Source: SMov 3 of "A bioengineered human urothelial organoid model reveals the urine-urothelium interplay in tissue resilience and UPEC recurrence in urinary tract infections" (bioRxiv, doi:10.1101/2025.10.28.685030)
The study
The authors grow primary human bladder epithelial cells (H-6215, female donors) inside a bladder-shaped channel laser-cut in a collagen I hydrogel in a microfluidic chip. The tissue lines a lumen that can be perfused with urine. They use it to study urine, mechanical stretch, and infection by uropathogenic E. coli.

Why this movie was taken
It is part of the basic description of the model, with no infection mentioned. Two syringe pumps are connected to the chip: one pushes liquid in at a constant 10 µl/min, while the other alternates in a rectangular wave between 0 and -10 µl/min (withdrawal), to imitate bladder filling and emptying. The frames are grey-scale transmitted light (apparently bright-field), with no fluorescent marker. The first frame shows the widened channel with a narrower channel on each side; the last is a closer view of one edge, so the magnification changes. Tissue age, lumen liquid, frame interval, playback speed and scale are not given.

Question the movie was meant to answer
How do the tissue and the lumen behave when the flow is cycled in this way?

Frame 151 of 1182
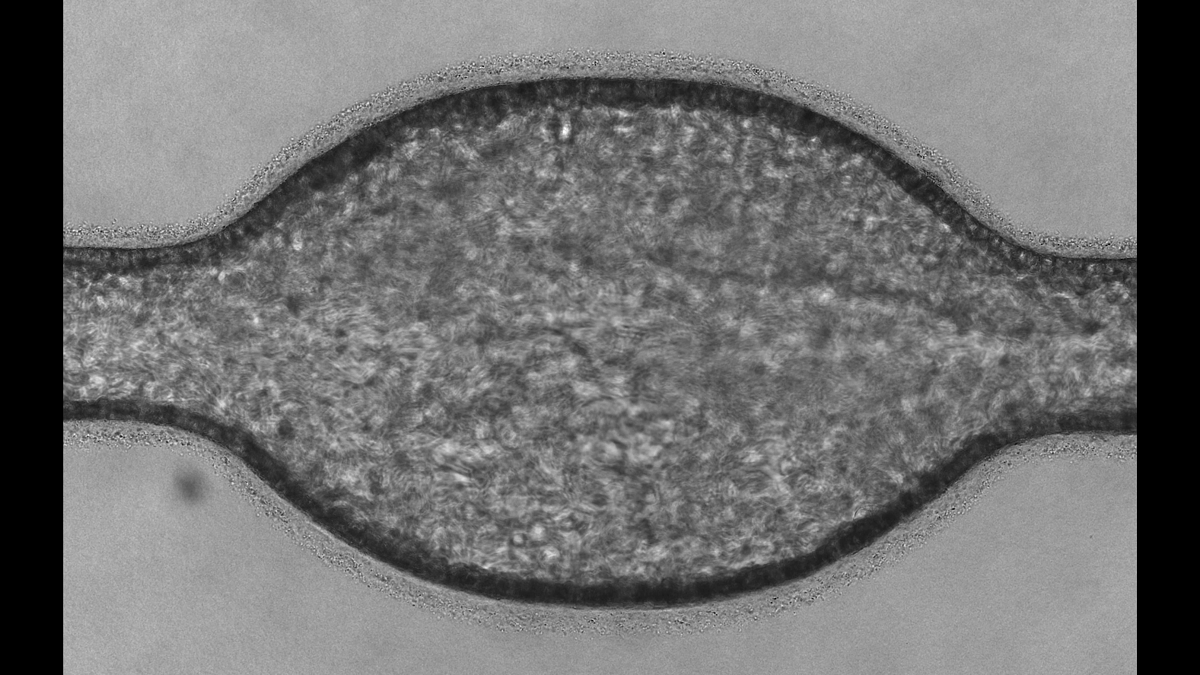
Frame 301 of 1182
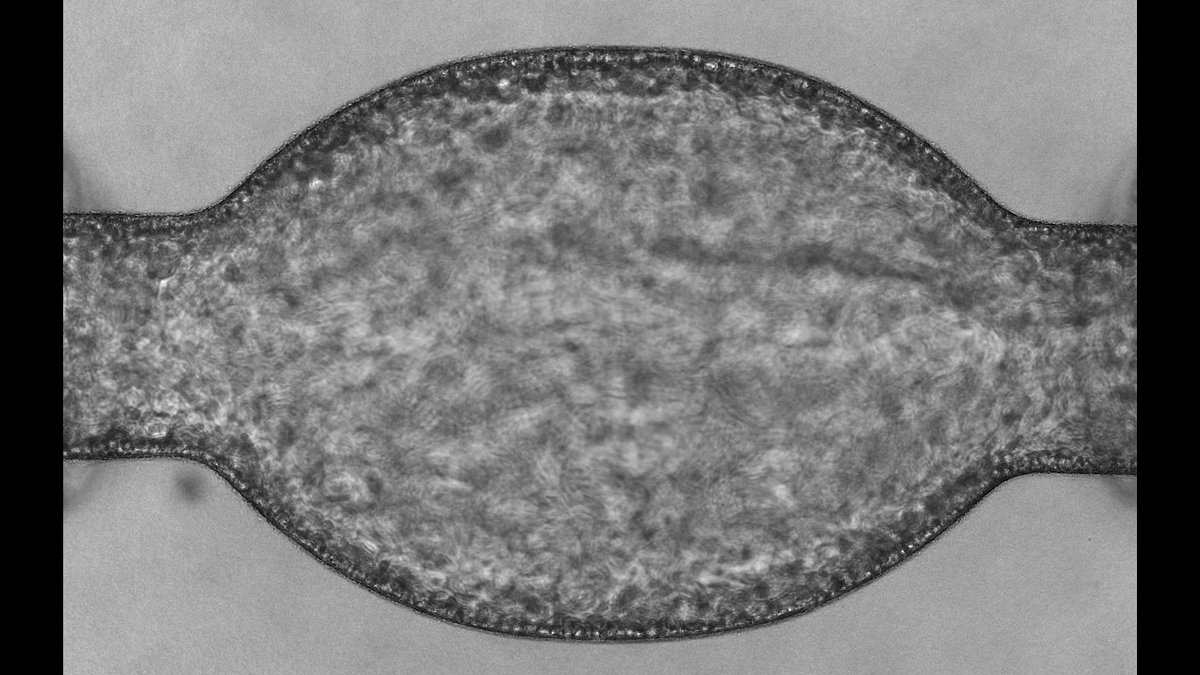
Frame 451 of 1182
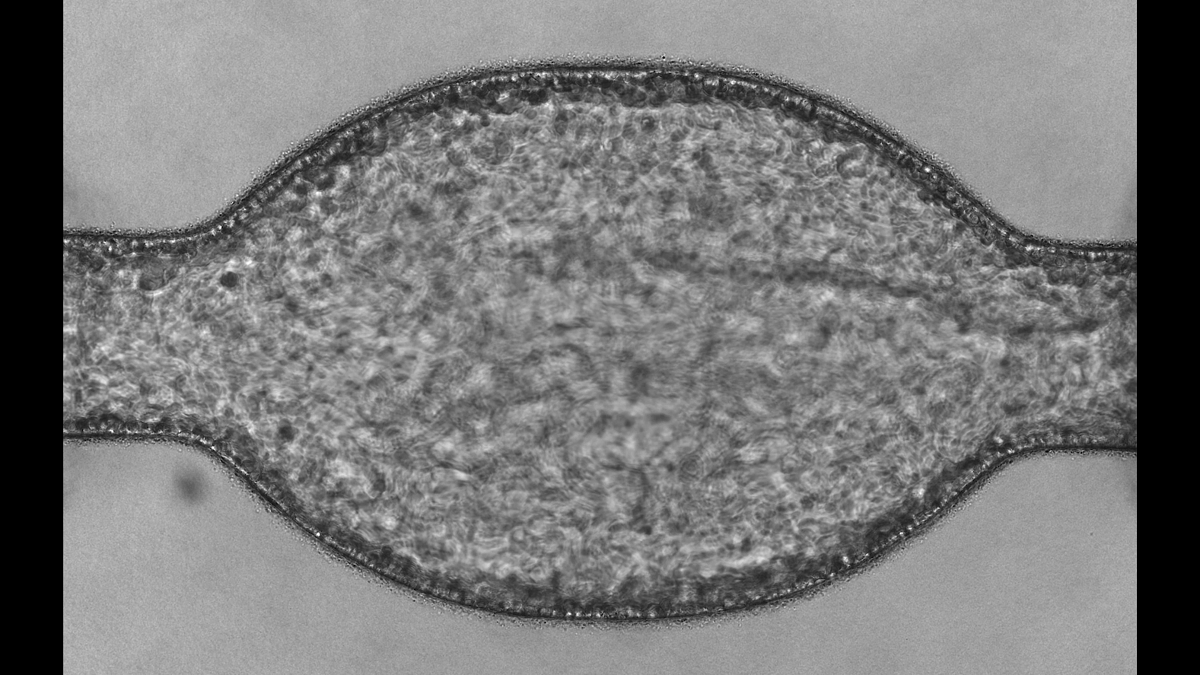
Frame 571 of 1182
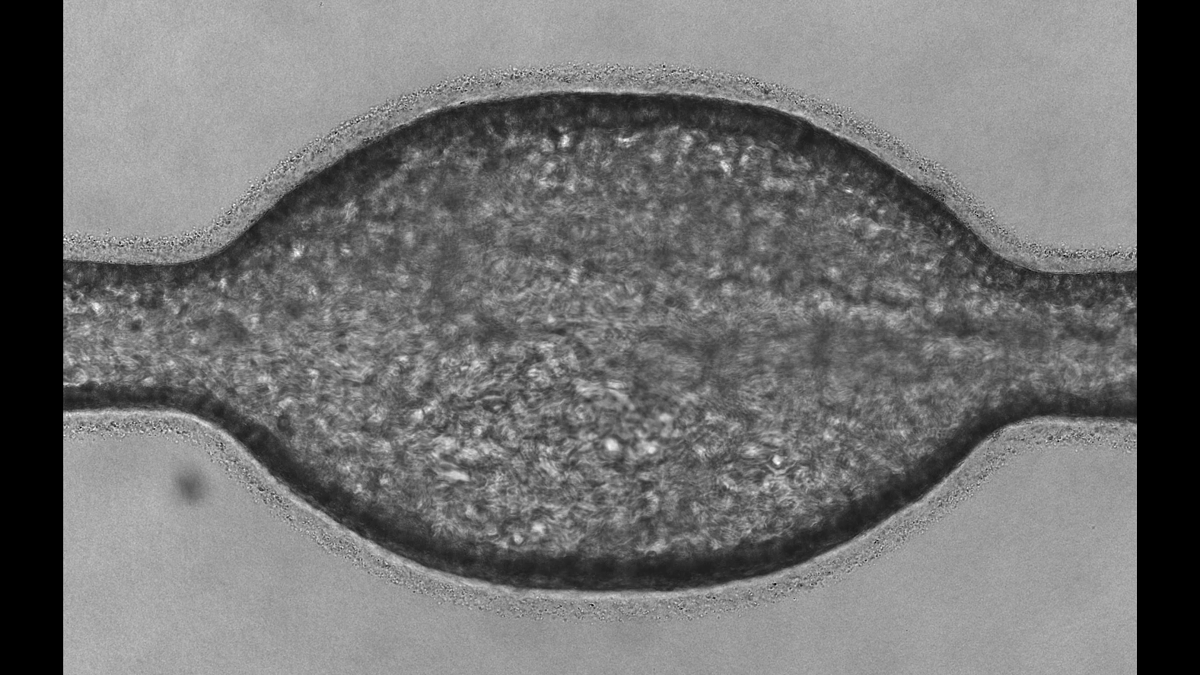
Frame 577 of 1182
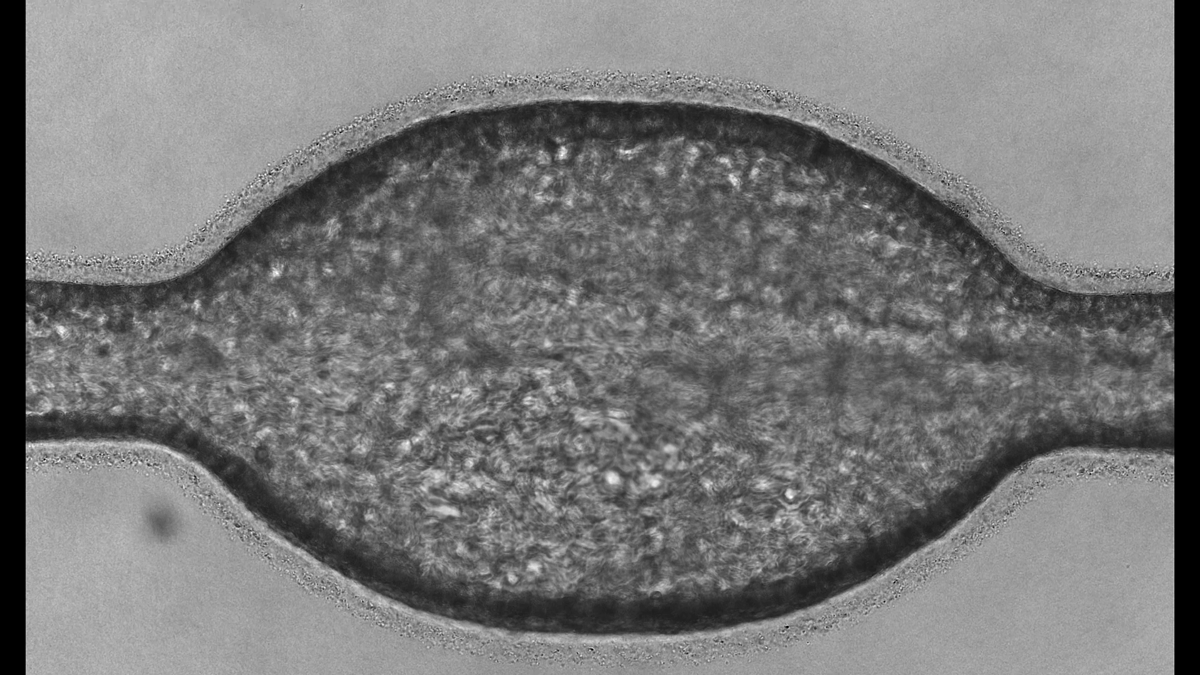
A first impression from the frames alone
Curved fronts appear in the gel beside both necks only when the lumen is full. Seen: shaded curved lines, absent at rest, are visible in the gel beside both necks by frame 236. They are clearest at 337-405, still present at 438, nearly gone at 451 and absent by 472. They lie outside the lining and rim, occur at both ends, and are not explained in the notes. Inference: fluid may reversibly lift the gel from the chip floor or roof. Alternatively, an out-of-focus swelling channel or gel boundary just beyond the field may come into view. A fluid blister would be a hidden storage or leak path, and could contribute to both the filling plateau and the emptying under nominally equal flows.

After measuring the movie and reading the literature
Shaded fronts near mini-bladder ends during filling
In the one filling cycle that shows both ends of this chip-grown bladder, a blurred shadowed front moves in from each end while the necks widen and withdraws on emptying; the gel may be bulging or lifting off the chip there, but that cause is untested.

What could not be tested comes first. The movie has no tracer, no depth and no view of the channel mouths. It cannot show whether liquid lies behind the fronts, and it shows the necks in one cycle of one device.

The observation itself is sound. When the mini-bladder fills, shaded curved lines appear in the gel beside both necks, in 4 of 4 corners. They rise from about 1.2 to 14-29 grey levels at about frame 380, while gel in the same columns farther off never passes 2.6. They begin at frames 205-235, when the necks are about 1.5 times their resting width, and are lost at 439-449. A fixed spot nearby does not follow, so the stage did not move.

The fronts travel. A dark band crosses each neck, moves about 40-50 px towards the bulb between frames 241 and 379, and withdraws. Over filling the lining texture there shifts only about 4 px. The band and arcs look like one structure, blurred where the neck wall is sharp, so probably at another depth; that is inference. In 4 of 4 corners the shading is stronger on emptying than on filling at the same neck width.

I first read this as a disc centred on each mouth. That did not survive. Two straight lines fit the arcs as well as a circle, and the outer-edge circles miss the neck band by about 32 px at frame 379. The right end could hardly be refitted.

The device drawing shows the gel ending between PDMS tips just outside the field. Pressure at the mouths could lift the gel off the floor or roof; I give this about 40%. Squeezing of gel that stays attached is nearly as likely, at about 35%: the full neck almost fills the gap between the tips, the lining texture converges on the front from both sides, and soft gel also recovers late. An out-of-focus swollen mouth is about 15%.

The paper uses the movie only to demonstrate stretching and does not mention the fronts. Fig 1H shows dextran colour outside the necks of another device, which may be plain diffusion. Collagen detaching from chip walls is known, driven by contracting cells (PMC11323005). If the fronts are separation, what is new is its reversal within one filling cycle. This concerns chip engineering, not bladder biology. Lumen dextran, beads in the gel and z-stacks of a wider field would decide it.

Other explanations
1. Gel still attached but squeezed, domed or wrinkled in front of the PDMS tips: about 35%. For: full neck half-width about 130 px against a half-gap between tips of about 136 px (scaled from Fig S1D), so strong compression is expected; texture converges on the front from both sides; straight-line arcs fit as well. Against: the front outruns the texture about tenfold, though a lens-like shadow could do so.
2. Out-of-focus outline of a swollen mouth, gel end or wider lumen level: about 15%. For: the mouths lie just outside the field. Against: at frame 379 the arc is about 200 px from the axis at the field edge, while the sharp neck wall is at about 130 px.
3. Roof or coverslip flexing, or something else out of plane: about 7%. Not separable here.
4. Drift, illumination, stage movement or zoom: under 3%. Control gel at most 2.6, fixed spot steady, zoom only after frame 575.

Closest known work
Nearest opened: PMC11323005. Same: type I collagen detaching from microfluidic device walls, seen in bright field. Different: driven by contracting tumour cells over days, not reversed, no pumping. What is left as new: reversible fronts at both ends within one filling cycle; whether they are detachment is unproven.
PMC9712807 (opened): review that describes the open-ended tubular organoid chip (Nikolaev 2020); the passages seen mention no lift-off. The 2020 paper itself was not found by search.
PMC6414978, PMC7463524 (not opened, abstracts): pressure blister tests with circular debonding round a hole.
PMC12630036 (not opened): laser-cut collagen channels under flow.
PMC13175293 (not opened): stretchable collagen colon chip; abstract reports gel softening.

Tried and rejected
Gel boxes in a check included the moving wall (values of 50-60) and were replaced. Whole-strip normalisation in a check was contaminated by the bulb and replaced. A disc centred on the mouths was my first reading; a straight-line comparison and the band mismatch removed support for circularity, and I dropped it. That the arcs only darken in place was rejected: band and half-depth radius move. That lining texture stays put was corrected: it shifts about 4 px, in opposite senses on the two sides of the front. The first spot-tracking box missed the spot and gave no value; repeated in a check. Band minima are ambiguous at some frames: right x=1118 at 271, left 146 at 435. Link to the filling plateau: bulb width creeps from 593 to 606 px while necks and arcs keep growing, which ordinary compliance also gives; volume is not measurable. Emptying under nominally equal flows was not tested.

